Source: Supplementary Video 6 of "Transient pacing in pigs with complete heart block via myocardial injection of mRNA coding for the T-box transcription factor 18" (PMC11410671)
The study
The authors inject synthetic mRNA without any carrier into heart muscle of rats and pigs, and test whether mRNA coding for the embryonic transcription factor TBX18 changes the electrical behaviour of the muscle cells. mRNA coding for GFP is the control.

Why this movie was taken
It is the GFP mRNA control heart before the atrioventricular (AV) node is ablated; companion movies show this condition after ablation, and TBX18 mRNA hearts before and after. A healthy rat was injected at the left ventricular free wall. Three days later the heart was removed, perfused by the Langendorff method and loaded with the voltage-sensitive dye Di-4-ANEPPS. Single panel; the labels give treatment (GFP mRNA) and rhythm (Sinus Rhythm). Colour shows the optical voltage signal; no colour scale is given. The grey circle marks the injection site. A white star appears in some frames; its meaning is not stated. The printed clock runs from 0 to about 512.6 ms. No scale bar.

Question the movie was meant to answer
In a control heart in sinus rhythm, where does electrical activity begin on the imaged surface, and how does it spread relative to the injection site?

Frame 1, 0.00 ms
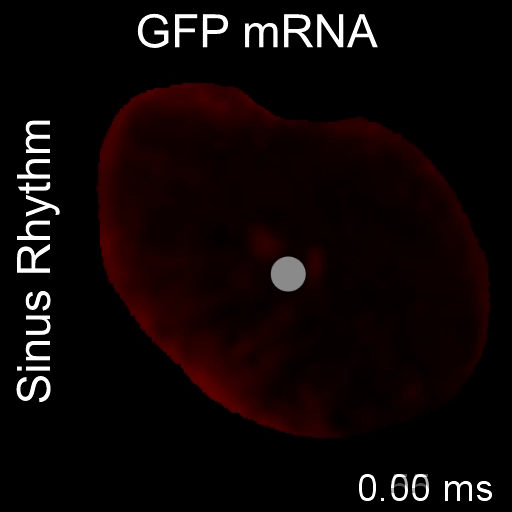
The ventricles of this rat heart form one electrically coupled sheet. Each myocyte rests at a strongly negative voltage held by potassium current, fires when sodium channels open, and passes the impulse to its neighbours through gap junctions. In sinus rhythm, the sinoatrial node sets the beat. The impulse crosses the atria, is delayed at the AV node, then runs quickly through the His-Purkinje network, which excites the inner wall first. The epicardium seen here therefore usually fires where these internal wavefronts break through, often at several places almost together. Di-4-ANEPPS sits in the myocyte membrane and reports voltage, so the signal should follow depolarization and recovery.

With AV conduction intact, the movie asks whether the GFP mRNA site on the left ventricular free wall is simply captured by this wave. GFP encodes no channel or pacemaker regulator, so I expect the site to follow the wave rather than start it.

At the start, most of the ventricular surface appears to be at rest between beats, with low signal and no coherent wavefront. The weak signal along the margin, strongest on one side, and in small patches beside the site is probably baseline noise, edge or motion effects, or the tail of recovery; one frame cannot separate these from early activation.

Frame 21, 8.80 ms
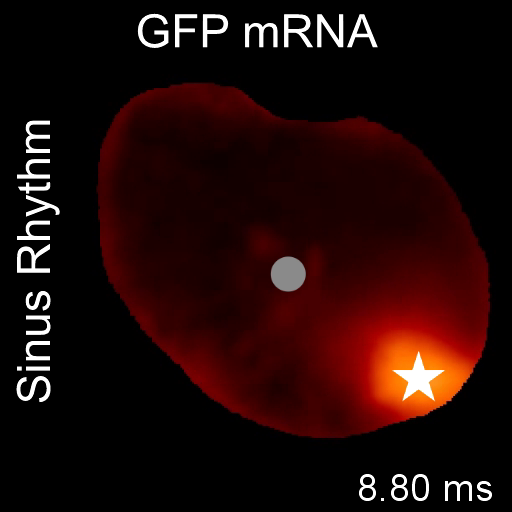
The first epicardial myocytes to fire lie near the ventricular margin, well away from the GFP mRNA site, most likely where a Purkinje-fed wave crossing the wall from inside reaches the surface. This region is still quiet at about 3.3 ms, shows a faint rise by 6.6 ms, then depolarizes steeply between 7.15 and 8.80 ms as sodium current takes over and the active patch widens. The dim early phase fits a wave approaching from below, because the dye also collects signal from beneath the surface; scattered light and averaging probably add to the soft halo.

The star appears at about 8.25 ms over this focus, so it probably marks earliest activation. An ectopic focus could look similar, but the sinus label and intact AV node favour breakthrough.

Myocytes on the far side of the injection site remain near rest. Signal on the site's focus-facing flank, and at one spot on the opposite margin, is already edging up to about a fifth of full scale by 8.80 ms, while the focus is past half. This may be excitation arriving below those places or scattered light; either way, both follow the focus.

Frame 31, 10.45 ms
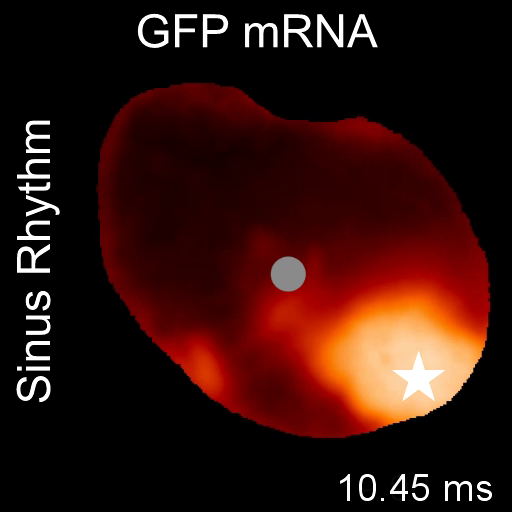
The first breakthrough is now recruiting neighbouring epicardium: depolarized myocytes pass current through gap junctions and bring resting cells to sodium-channel threshold. Cells at the focus reach a high, fairly even signal, as expected near the action potential peak, while the front advances inward toward the GFP mRNA site. Spread is uneven, with the strip of ventricle along the nearby margin lagging. Fibre direction could cause this, but so could the angle at which the wave from inside meets the surface.

A second group of myocytes on the opposite margin climbs from about 9 ms and passes half of its upstroke at about 10 ms, roughly 1.5 ms after the focus. Quieter tissue separates it from the first focus, so it is probably another Purkinje-fed breakthrough, which favours conducted sinus activation over a single ectopic source.

Tissue on the injection site's focus-facing flank is also about halfway up its upstroke by 10.45 ms, about 2 ms behind the focus, with slightly dimmer muscle still lying between them. Excitation is probably surfacing there from below. Muscle on the site's far side has barely begun to rise, so the site is being approached and is not leading.

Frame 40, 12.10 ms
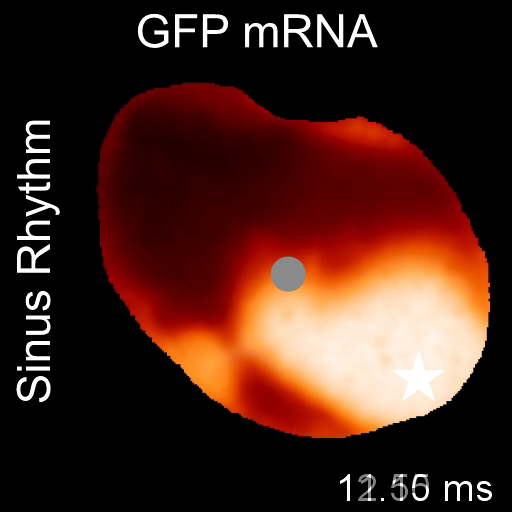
Two activation sources now merge, so the wave takes in the tissue bordering the GFP mRNA site faster than spread from the first focus alone would. Myocytes just beside the site, on the side facing the focus, brighten in place at about 11.0 ms while still separated from the main front by dimmer tissue. By 11.55 ms the two areas have fused. This in-place rise suggests that the transmural wave is surfacing there too.

That patch lags the starred focus by about 2 ms, which argues against the injection site pacing the beat. Depolarized tissue now borders the site, while muscle beyond it stays near rest.

The group on the opposite margin enlarges and begins to join the main wave, leaving a late strip between them. A third marginal area, across the quiet muscle, passes half of its upstroke at about 11.4-11.7 ms, some 3 ms after the starred focus and well ahead of the muscle around it, so it is probably another breakthrough, although edge effects remain possible. Multiple origins fit Purkinje-delivered sinus activation.

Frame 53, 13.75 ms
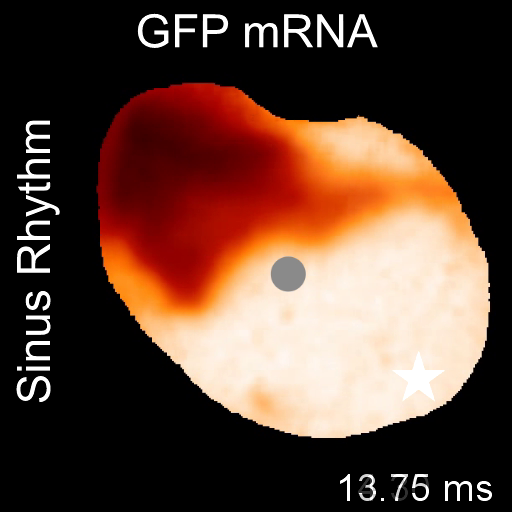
The GFP mRNA site is now captured by the conducted wave: by about 13.2 ms, myocytes on all sides of it have depolarized, and the front has moved just beyond it. The marker hides the tissue beneath, but its surroundings fire without delay or block, so three days of injection and GFP expression have not visibly disrupted conduction here.

The third marginal group climbs steeply and spreads inward, making a real breakthrough more likely than an edge effect. Between it and the main front, myocytes rise across the whole strip, not only at its borders, probably because the wave is also arriving from below or both fronts are supplying current.

The late strip near the starred focus shrinks from its borders to a small remnant, its cells excited by surrounding fronts. Earlier-activated muscle stays depolarized, with sodium channels presumably inactivated, so merging waves cannot re-excite it. The farthest region, beyond the site, remains mostly at rest, with excitation approaching along both margins.

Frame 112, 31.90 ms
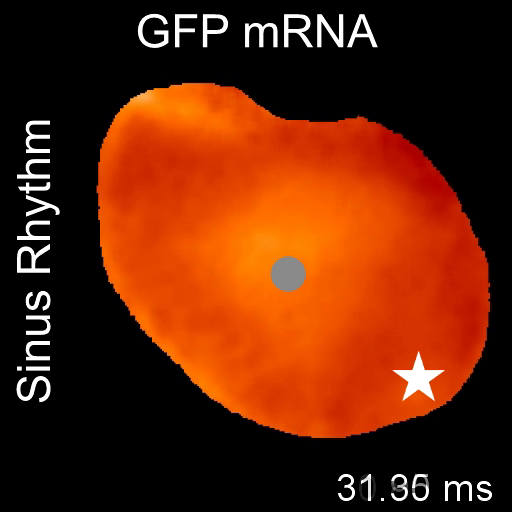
The ventricles complete activation and then begin repolarizing. The front sweeps beyond the GFP mRNA site into the last resting muscle, which shrinks to a marginal pocket by 17.05 ms and is fully depolarized by about 19.9 ms. Measured at half upstroke, the visible epicardium fires within about 9 ms, from roughly 8.4 to 17.3 ms, consistent with coordinated conduction and no visible block.

Recovery starts before activation ends: signal is already falling along the margin near the third breakthrough at 18.70 ms, then declines across the whole sheet by 31.90 ms. This fall is much slower than the upstroke. Rat ventricular myocytes have large transient outward potassium currents and little plateau, so early repolarization is expected.

Recovery does not simply retrace activation. The third breakthrough fired after the starred focus yet recovers further, while muscle around the injection site lags behind some later-activated tissue. Regional potassium-current differences probably contribute; a local injection effect remains possible, as does contraction artefact, which is known to distort the repolarization phase far more than the upstroke (PMC10952556).

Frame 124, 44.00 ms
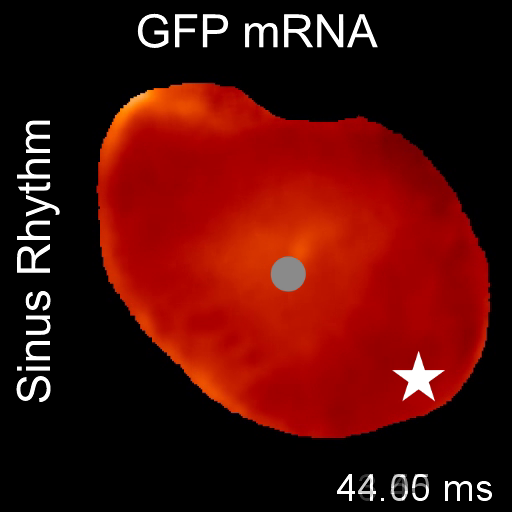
The ventricular myocytes keep repolarizing together. Signal falls smoothly across nearly the whole sheet over these 12 ms, with no moving front, as expected when each cell recovers through its own currents: L-type calcium current inactivating while voltage-gated potassium currents, later aided by inward rectifier current, carry charge out. Gap junctions probably smooth differences between neighbours.

The muscle around the GFP mRNA site still recovers later than the starred focus and the third breakthrough. This lag is broad and graded, extending well beyond the marker, which favours regional differences in action potential duration. A small spot touching the site stands out more as its surroundings decline. It never shows a new upstroke, so it is not ectopic firing; local injection injury or motion could explain it.

Parts of the margin retain high signal while adjacent muscle falls. Contraction shifting the heart's edge is a likely cause, so these rims are weak evidence for delayed recovery.

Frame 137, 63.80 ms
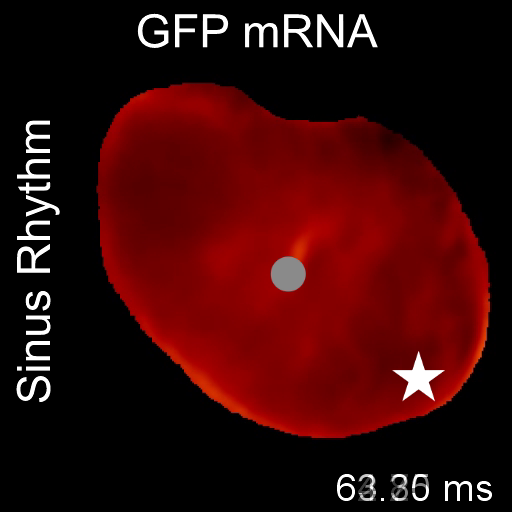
The ventricular myocytes are now deep in late repolarization: potassium currents, increasingly the inward rectifier, are probably bringing them back toward rest. Signal keeps falling smoothly over these 20 ms, with no new upstroke or moving front, so the GFP mRNA site starts no extra beat.

The broad late-recovering zone around the site dims but does not disappear. Its muscle is half recovered only at about 47-54 ms, roughly 36-41 ms after its own upstroke, compared with about 30 ms near the star and 20-22 ms at the third breakthrough and in the muscle beyond the site. By 63.8 ms it still keeps about 40% of full signal, against about 25% beyond the site. If motion contributes little, these are substantial, graded differences in action potential duration. Muscle beyond the site becomes one of the most recovered areas although it was among the last to fire.

The spot touching the site emerges as a narrow, curved streak that declines more slowly than its neighbours. Motion at a vessel or needle-track scar is more likely than prolonged depolarization, but this remains a guess.

The bright rim beyond the site loses much of its signal, so some of it may have been truly late recovery; rims persisting elsewhere still suggest contraction artefact.

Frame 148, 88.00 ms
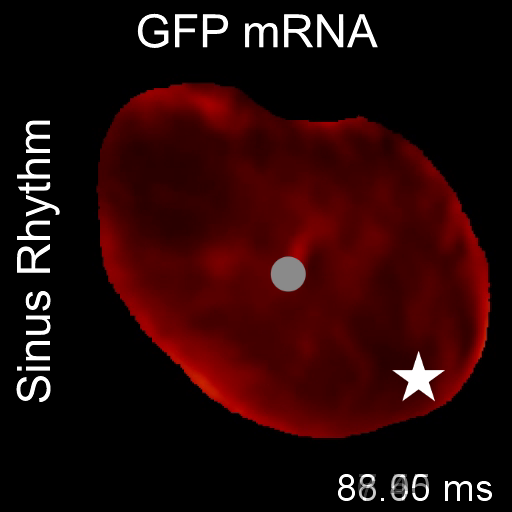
The ventricular myocytes are nearing the end of repolarization, about 80 ms after the first breakthrough. Signal keeps falling slowly and without a moving front, but it has not yet reached its pre-beat level: the sheet still averages about a fifth of full signal, with only the muscle beyond the GFP mRNA site much lower. At this stage, inward rectifier current probably draws most cells toward rest, letting sodium channels recover from inactivation and restoring excitability. Even so, neither the site nor the starred focus fires again.

The streak touching the site now fades along with its neighbours, so its slow decline earlier was not a sustained depolarization. A dark patch sharpens alongside it; such a bright-dark pair fits tissue shifting at a fixed structure, though local scar remains possible.

Muscle along the margin near the notch holds its signal while the interior falls, without any upstroke spreading inward. Contraction, which outlasts the action potential, probably moves the edge. The remaining mottling is therefore weak evidence for differences in recovery time.

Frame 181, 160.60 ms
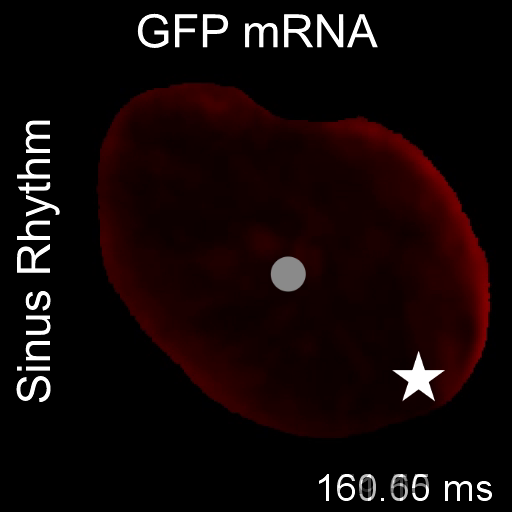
The ventricular myocytes finish recovering and settle toward electrical diastole. Signal keeps draining across the sheet, fading from the interior first and slowing after about 136 ms, until only a faint rim remains. Inward rectifier current probably now clamps most cells near their resting potential, while sodium channels become available again. The muscle should be excitable, yet neither the GFP mRNA site nor the starred focus fires, so the sheet appears to be waiting for the next conducted beat.

So long a tail is unusual for rat action potentials, so relaxation after contraction may contribute alongside slow final repolarization; motion is known to distort both this phase and the baseline (PMC10952556).

The streak touching the site and its dark partner largely vanish together by 160.60 ms, which fits tissue returning to position better than permanent scar. The rim between the notch and the star still sits well above its level before the first beat. No upstroke spreads from it, so a displaced edge is likelier than cells held depolarized there.

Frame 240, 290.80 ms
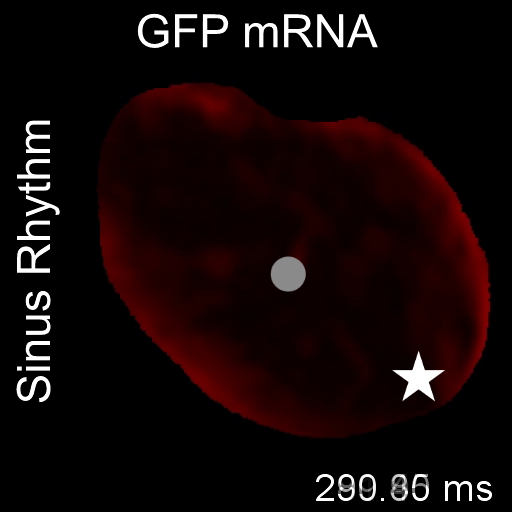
The ventricular myocytes remain in electrical diastole, about 280 ms after first breakthrough, waiting for the next conducted impulse. The sheet reaches its lowest signal at about 183-205 ms, when inward rectifier current presumably holds cells near rest.

Weak signal then returns, mainly along the margin opposite the starred side and near the notch, building until about 268 ms and changing little afterwards. This is not a new beat: the rise takes tens of milliseconds rather than the 1-2 ms of the earlier upstroke, stays dim and launches no wave inward. Working ventricular myocytes normally lack pacemaker depolarization, so late relaxation, chamber filling or baseline drift is more likely; slow depolarization cannot be excluded.

Beside the GFP mRNA site, one faint patch fades while a thin streak appears on another flank. This exchange without an upstroke fits tissue movement, and gives no evidence that the site is acting as a pacemaker during this long pause.

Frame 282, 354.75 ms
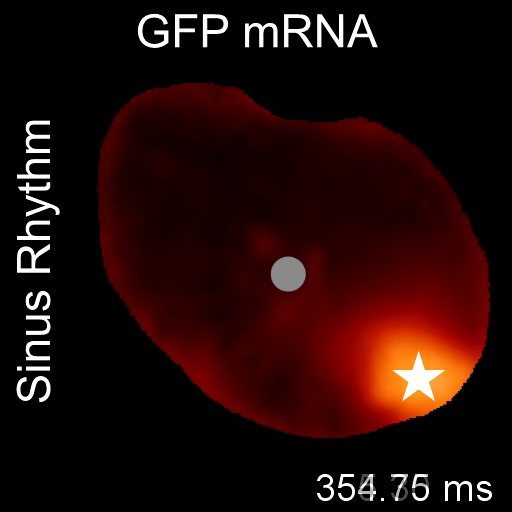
The atria probably fire before the next ventricular beat. Signal along the notch margin climbs within about 5 ms from about 304 ms, peaks near 310 ms at over half of full signal, and is gone by about 330 ms, while the ventricular interior stays at rest. So fast a rise fits an action potential upstroke rather than drift, and its weakening inward from the edge fits light from atrial muscle lying against the ventricular base. The ventricles follow about 48 ms later, in the range of the 39 ms PR interval reported for perfused rat hearts (PMC6628866), as AV nodal delay would predict. This favours conducted sinus activation, although no atrium is directly in view.

The same starred myocytes then fire first, 346 ms after their previous upstroke (about 173 beats per minute). They show a faint rise near 352.3 ms, then depolarize steeply from about 353.1 to 354.75 ms, consistent with sodium-current activation after full recovery from inactivation. Repeated breakthrough at one place favours a fixed Purkinje exit over a chance ectopic beat.

The slower marginal glow fades before the beat without launching a wave, which makes pacemaker depolarization there unlikely. The GFP mRNA site's focus-facing flank has only begun to rise by 354.75 ms, so the site again follows rather than leads.

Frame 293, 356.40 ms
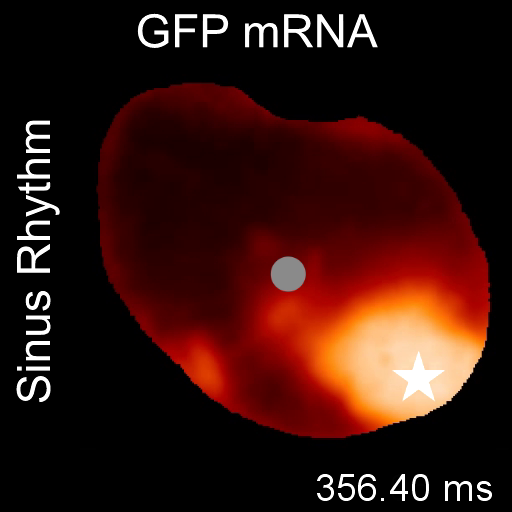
The ventricular myocytes are repeating the first beat's activation sequence almost step for step. Cells around the starred focus reach a high, even signal, and the active area roughly doubles in width within 1.65 ms as gap-junction current brings neighbouring epicardium to sodium-channel threshold. Its front heads toward the GFP mRNA site, while the strip along the adjacent margin lags again. That same lag in both beats points to fixed fibre architecture or Purkinje delivery rather than chance.

The second marginal group separates out by about 355.85 ms, with dim muscle between it and the focus. Its delay after the focus matches the first beat, which strengthens the case for two Purkinje-fed breakthroughs.

Myocytes on the site's focus-facing flank now rise in place and reach about half of their upstroke by 356.40 ms, probably from the wave surfacing there. This is about 2 ms after the focus, again as in the first beat. The other flanks stay dim, so the site is still not leading.

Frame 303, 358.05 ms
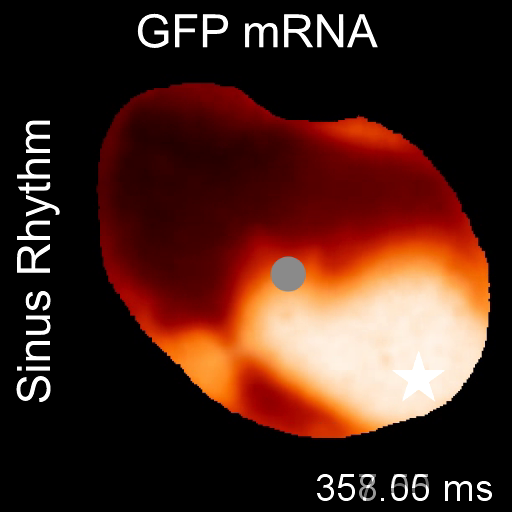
The conducted wave captures the muscle bordering the GFP mRNA site through two merging sources, as in the first beat. Myocytes on the site's focus-facing flank rise in place while a dimmer gap still separates them from the starred focus. The gap fills by about 357.5 ms, and the front keeps a notch between the two lobes, as expected if a transmural wave surfaces at the flank while epicardial spread arrives from the focus. The flank again lags the focus by about 2 ms, and cells on the site's far side are approaching the middle of their upstroke by 358.05 ms, so the site is not pacing this beat.

The second marginal group widens and nearly joins the main wave, enclosing the late strip. The front bordering that strip stays sharp while the strip itself rises only slowly. No early breakthrough seems to lie beneath it, and conduction across fibres may add to the delay.

The third marginal group climbs again from about 356 ms and passes half of its upstroke near 357.4 ms. Its recurrence on schedule makes it a likely true breakthrough.

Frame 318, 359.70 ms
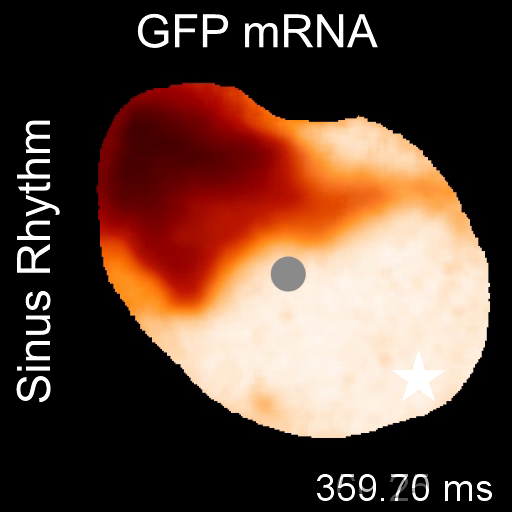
The conducted wave captures the GFP mRNA site again. Myocytes on its far side pass through most of their upstroke by about 359.2 ms, the notch between the two merging lobes fills, and the front then moves just past the site. The surface reaches the same stage as in the first beat at the same delay after the starred focus, well within one camera sample, and conduction around the site is no slower than elsewhere on the sheet, so the site causes no visible delay or block in either beat.

The third marginal group depolarizes steeply and widens inward, while muscle between it and the main front rises along its whole length, probably from transmural arrival plus current from both fronts.

The late strip near the focus closes within about 1.5 ms as surrounding fronts converge and its remnant rises in place. Slow cross-fibre conduction is therefore at most part of the explanation for its delay.

Beyond the site, the resting muscle is again being enclosed along both margins, and a diffuse rise ahead of the front suggests excitation approaching from below.

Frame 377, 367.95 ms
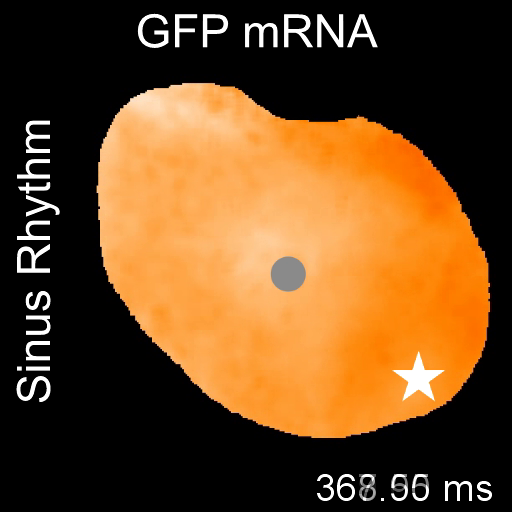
The ventricles finish their second activation and begin repolarizing within the same few milliseconds. Between about 359.7 and 362.5 ms, converging fronts consume most of the resting muscle beyond the GFP mRNA site. They leave only a shrinking marginal pocket at 364.10 ms, which is fully depolarized by 365.20 ms. Much of this muscle rises in place, which suggests transmural arrival as well as surface spread. Measured at half upstroke, total activation again takes about 9 ms and ends in the same pocket, so neither beat shows block around the site.

Cells near the star and third breakthrough are already losing signal by 362.5-364 ms, probably through transient outward potassium current; the whole sheet then declines by 367.95 ms. The third breakthrough again recovers furthest despite firing after the star, while muscle beside the site again lags some later-activated tissue. Because this pattern recurs so soon after the upstroke, before much shortening is likely, contraction artefact becomes a weaker explanation. Regional potassium-current differences remain likeliest, though an injection effect is not excluded.

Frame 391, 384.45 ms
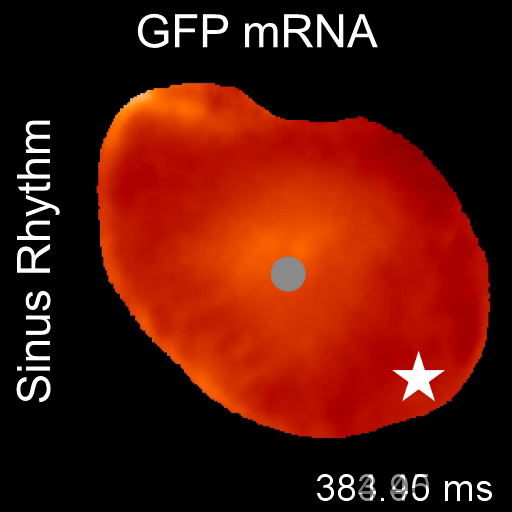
The ventricular myocytes repolarize for the second time, each probably through its own calcium-current decay and potassium currents. Signal falls everywhere at once over these 16 ms with no travelling front, about 30 ms after the starred focus fired.

Muscle beyond the GFP mRNA site, away from the star, fired last and was still bright a few milliseconds ago, yet by 367.95 ms it has already slipped just below the tissue around the site. The gap then widens: by about 378 ms this muscle holds a little over half of full signal while the site's surroundings keep about 70%, and by 384.45 ms it has dropped below the starred focus and approaches the third breakthrough. This overtaking indicates shorter action potentials there, as in the first beat.

Late recovery contracts toward the site as a graded zone, with the small spot touching the marker reappearing. The recurrence of the broad zone suggests a fixed tissue property, either regional potassium-current density or a local injection effect; without uninjected muscle for comparison, neither can be excluded. Contraction would also repeat with every beat and could produce the small spot. No new upstroke arises there.

Rims near the notch and along the margin opposite the third breakthrough stand out as the interior falls, so contraction probably contributes again.

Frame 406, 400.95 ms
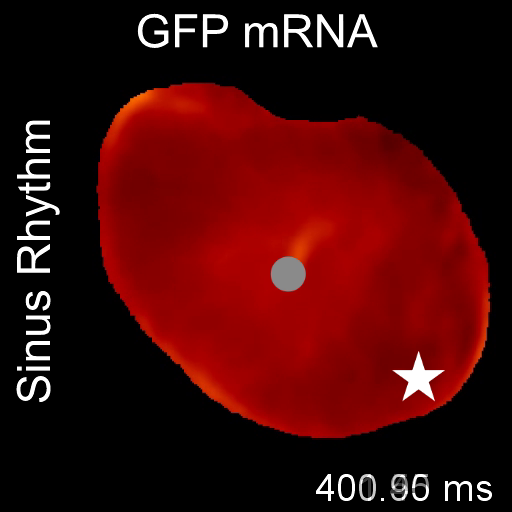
The ventricular myocytes pass through late repolarization again, with potassium currents, increasingly the inward rectifier, probably returning them toward rest. Signal falls smoothly across the sheet with no front or new upstroke. The late-recovering zone shrinks toward the GFP mRNA site and loses contrast, but it has not merged with its surroundings: about 46 ms after the starred focus fired, muscle beside the site keeps about 45% of full signal, against about a third near the star and beyond the site. The same gap was present at this delay in the first beat. Muscle beyond the site, away from the star, fired late yet is now among the most recovered, again indicating shorter action potentials.

The spot touching the site again resolves into a narrow, curved streak that fades more slowly than its neighbours. Gap-junction coupling should blur so sharp a voltage difference, and contraction would repeat with every beat, so motion at a vessel or needle track is likelier than prolonged depolarization; poorly coupled scar remains possible. Persistent rims, including one emerging beside the star, also suggest edge motion.

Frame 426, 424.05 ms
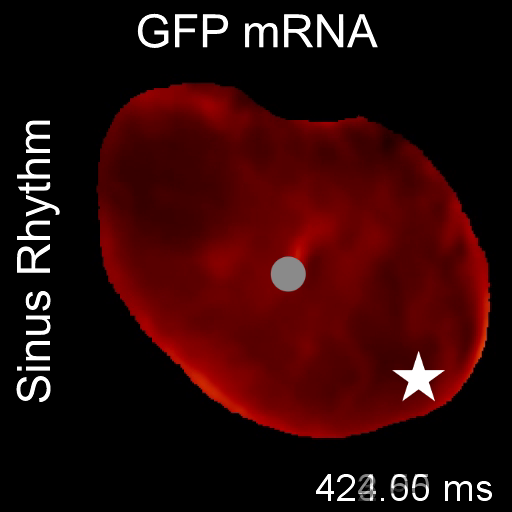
The ventricular myocytes are in the last phase of repolarization, about 70 ms after the starred focus fired. Inward rectifier current is probably drawing most cells back to rest, which lets sodium channels recover and restores excitability. Signal drains steadily across the sheet with no front or upstroke, so neither the GFP mRNA site nor the focus re-excites the tissue.

Muscle beyond the site, away from the star, again becomes the most recovered region although it fired late, which strengthens the case for intrinsically shorter action potentials there. The bright rim bordering it dims gradually and has lost much of its excess only by about 424 ms, as at the same delay in the first beat, while rims beside the star and opposite the third breakthrough persist, so contraction probably still affects those edges.

The streak touching the site narrows and dims, and a dark patch reappears alongside it. This bright-dark pair again fits tissue shifting at a fixed structure better than prolonged depolarization. A faint spot on the site's far flank stands out only because its surroundings fall faster, not because its cells fire.

